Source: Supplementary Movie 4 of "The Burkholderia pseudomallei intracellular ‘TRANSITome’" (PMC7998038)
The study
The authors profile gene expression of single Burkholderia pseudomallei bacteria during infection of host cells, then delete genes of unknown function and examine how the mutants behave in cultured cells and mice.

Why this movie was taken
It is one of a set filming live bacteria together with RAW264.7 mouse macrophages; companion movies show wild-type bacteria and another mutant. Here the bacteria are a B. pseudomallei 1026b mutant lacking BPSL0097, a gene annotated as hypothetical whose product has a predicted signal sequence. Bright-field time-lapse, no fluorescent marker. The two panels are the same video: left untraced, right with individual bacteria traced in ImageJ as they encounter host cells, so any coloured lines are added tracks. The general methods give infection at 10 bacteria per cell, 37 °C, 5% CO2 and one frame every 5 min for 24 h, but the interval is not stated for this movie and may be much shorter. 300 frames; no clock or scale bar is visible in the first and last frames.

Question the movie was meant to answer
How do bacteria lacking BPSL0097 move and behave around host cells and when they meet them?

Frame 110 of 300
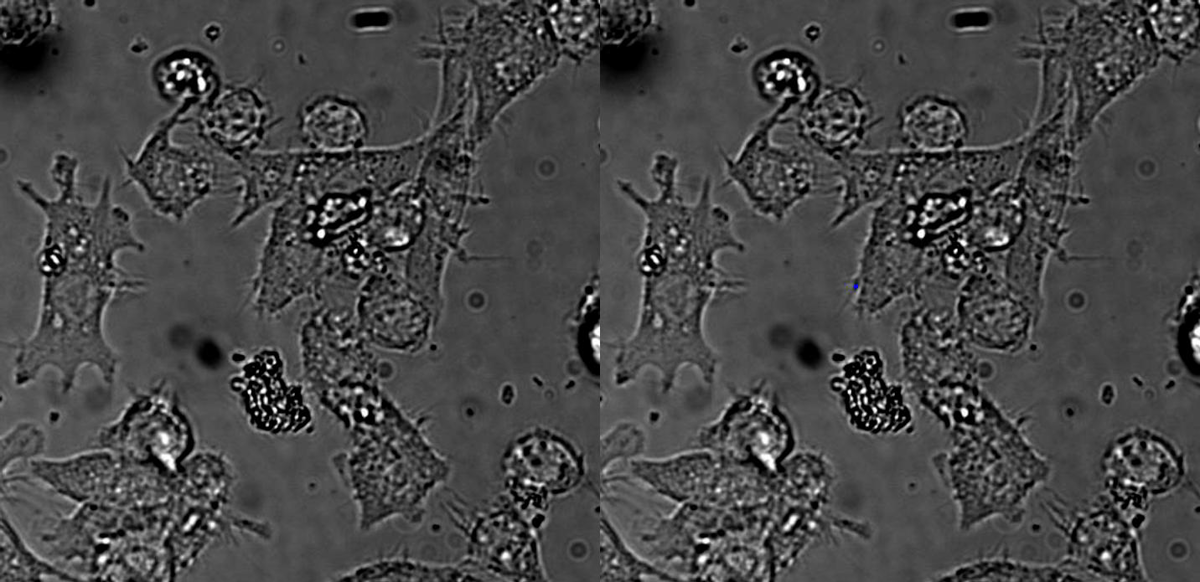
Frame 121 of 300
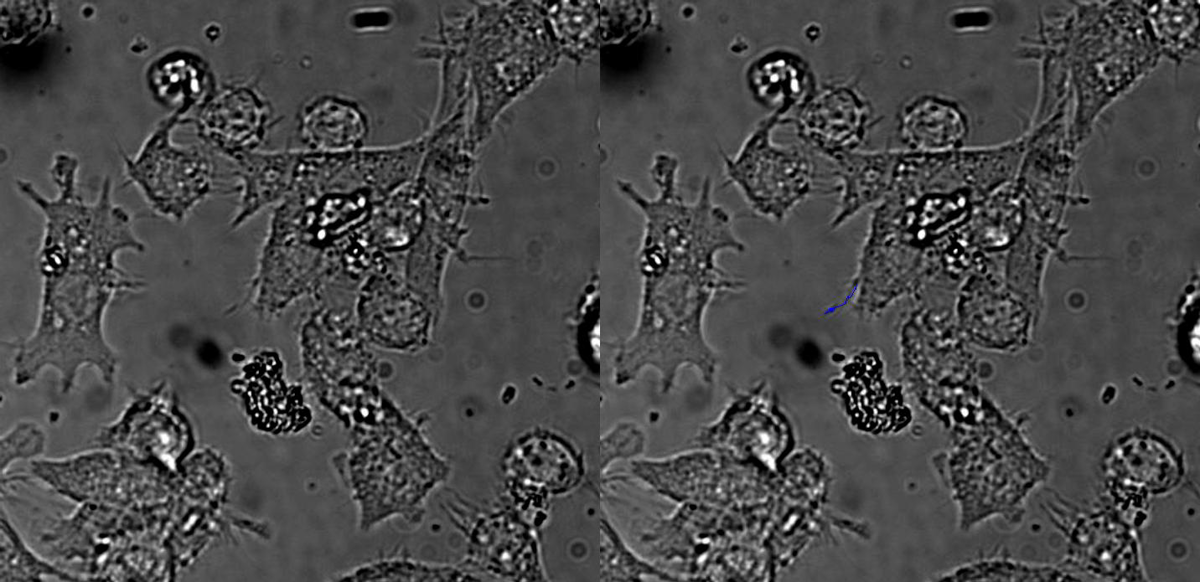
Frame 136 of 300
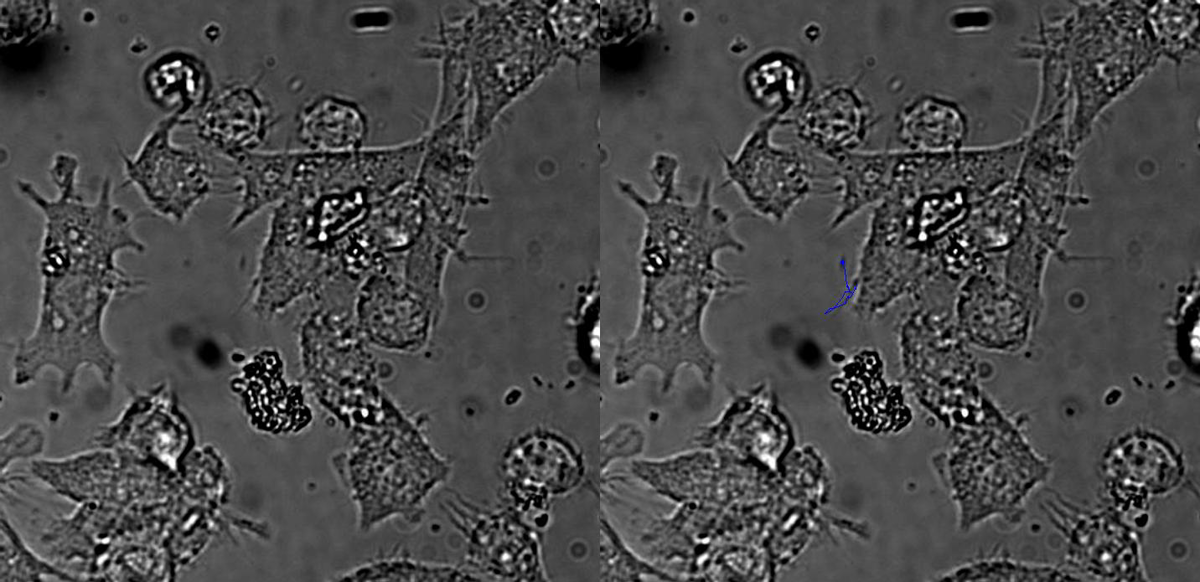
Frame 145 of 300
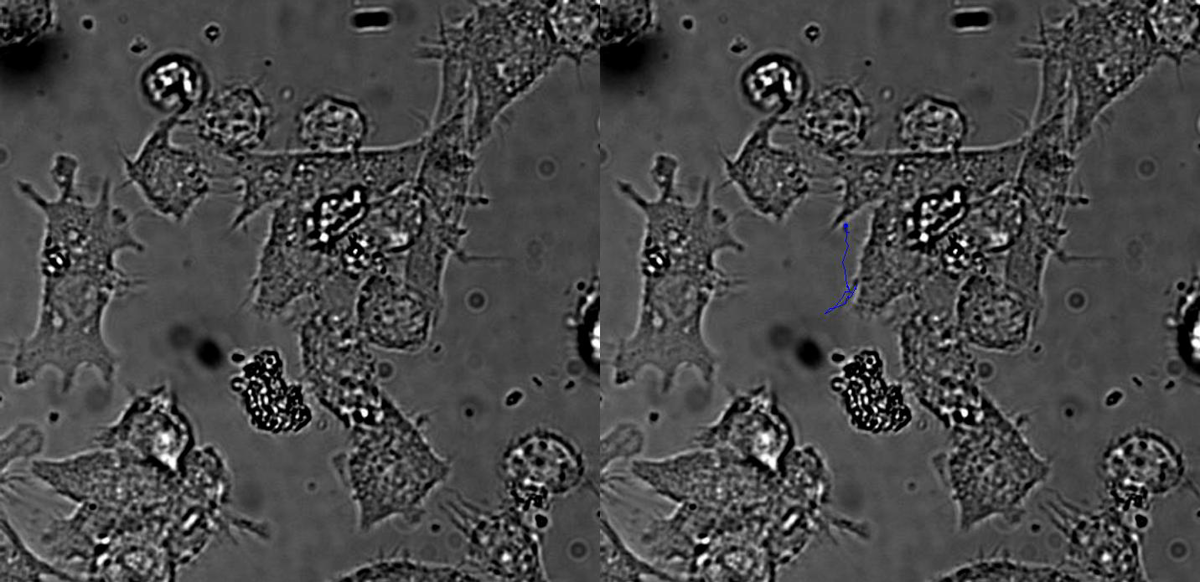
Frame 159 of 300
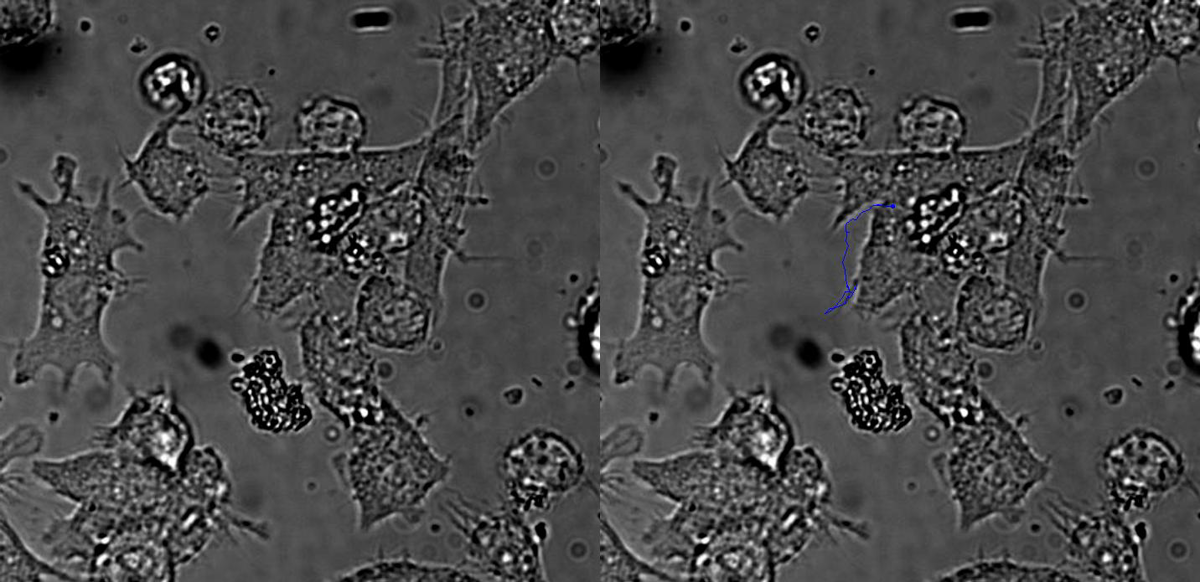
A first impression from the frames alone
Motile BPSL0097-deficient bacteria repeatedly meet macrophages but are held only briefly. Seen: the first bacterium leaves a cell edge, returns, visits a neighbour's protrusion, stalls in a junction, then crosses the group and leaves the field. The second touches a cell margin and leaves within a few frames. The third tangles on a cell, then crosses it and fades, so its fate is open. No cup or ruffle appears at any contact. Inference: the mutant can swim to host cells but contact does not become stable attachment. This fits loss of a surface adhesion function, but a few selected tracks in one movie cannot establish it.

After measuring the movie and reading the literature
Mutant bacteria visit macrophages but rarely stay put
In one movie, 3 of 3 traced Burkholderia lacking the protein BPSL0097 moved up to and over macrophages without staying at one spot for more than about 17 frames, while 4 of 4 traced wild-type bacteria stayed about 72 to 130 frames (2 of those 4 then left); the paper already reports the difference.

The tests that would settle the cause could not be done: automatic dwell for all bacteria failed because cell texture swamps detection, frame intervals are unknown, cell shapes differ between movies, and there is no film of the complemented strain. What follows is behaviour of 3 mutant and 4 wild-type traced bacteria.

The behaviour is real. The first mutant leaves a cell edge, returns, passes along the flank and over the macrophage clump, and swims off. The second shuttles along the flank of a spread cell. The third swims onto the upper cell, tangles and crosses it; its trace stops there, so its fate is open. In the untraced panel the traced points carry a change far above chance, even over cells (70-75% of frames against 0-7% for null).

None of the 3 mutants stayed within 4 um for more than 17 frames (17, 7, 10). All 4 wild-type bacteria did so for 72-130 frames, and all 3 BPSS1860 mutants for only 8-15. The mutant image scale is assumed, but the mutant/wild-type gap survives every scale and radius tried. Stationary wild-type rods are directly visible on cells.

Several results pull the other way. Two of 4 wild-type bacteria also leave, one with uncertain identity. A third wild-type bacterium keeps moving on the cells (27 frames within 1.5 um). The first mutant has a 62-frame run of moving contact with the clump. Mutants swim further per frame and host cells change faster per frame, so a longer frame interval could explain part of the gap. Wild type was filmed on rounded cells, and Salmonella is known to stop preferentially there. A dark cluster stays on one mutant-movie cell throughout, but its nature is unclear.

The best explanation, about 70%, is that loss of this surface protein reduces arrest on the macrophage while approach remains intact. The support for cause comes from the paper's plate assay, not from the film: 5+/-3% of wild-type attachment, with complement values close to wild type. The paper states the same conclusion, draws it in its model (Fig. 5), and a later paper names the protein Sap1. The finding is sound as description and already published. Only the dwell numbers and the wild-type departures are added here.

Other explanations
1) Host shape, about 35% as a contributor. Wild type was filmed on a rounded cluster, the mutant tracks mainly on spread cells. Salmonella prefers rounded cells and its transient stops need neither fimbriae nor TTSS-1. Against: the plate assay does not compare different cell shapes, yet still gives 5%.
2) Different clock or swimming speed, about 15% alone. Free steps 1.7-4.3 um/frame in the mutant (assumed scale) against 0.8-1.7 in wild type, and rounded-cell texture decorrelates faster in the mutant movie (0.44-0.48 against 0.70-0.73 at 100 frames). A longer interval in the mutant movie would reduce its frame counts for the same real dwell, so this works in favour of the rival. Against: the speed ratio is roughly 2-4-fold, the stay ratio roughly 4-19-fold; at the near ends these overlap, so it can explain part of the gap.
3) Choice of traced bacteria, about 30% as a contributor. Movies are titled to show attachment or its absence. A dark cluster stays on a rounded mutant-movie cell for frames 1-300; whether it is bacteria is unknown.
4) Trace artefact, about 5%: opposed by a check.
Contributors can act together, so these do not sum to one.

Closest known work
Nearest: PMC7998038 (source, opened by passages): same movie and same claim. Left as new: only dwell numbers and the note that 2 of 4 traced wild-type bacteria depart.
PMC9884982 (opened, passages): names BPSL0097 Sap1, a surface attachment protein; deletion of its activator also reduces attachment. Same gene and phenotype; no single-bacterium contact tracks in the passages read.
PMC3406100 (opened, passages): Salmonella near-surface swimming, transient adhesin-independent stops, docking; same kind of behaviour, other organism.
PMC5155295 (opened, passages): Pseudomonas swimming and pausing on host cells, Type IV pili dependent; other organism and adhesin.
PMC2955633 (abstract only): other Burkholderia adhesins.

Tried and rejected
Untraced-bacteria dwell: off-cell recall good (75/77, 31/37, 35/38) but about 159 detections per frame on mutant-movie cells, mostly texture, so on-cell dwell was unmeasurable and the on-cell recall is uninformative; its track speeds mix drifting objects with swimmers and were not used. A check gave no output; replaced by a check. No spliced or repeated frames. By eye the mutant on the clump could not be followed in the raw panel; a check supports a moving object there in 75% of frames. Wild-type blue's identity near frames 126-131 is uncertain because another rod is nearby. Contact masks are approximate, and the wild-type 117-frame run includes crossing the clump.

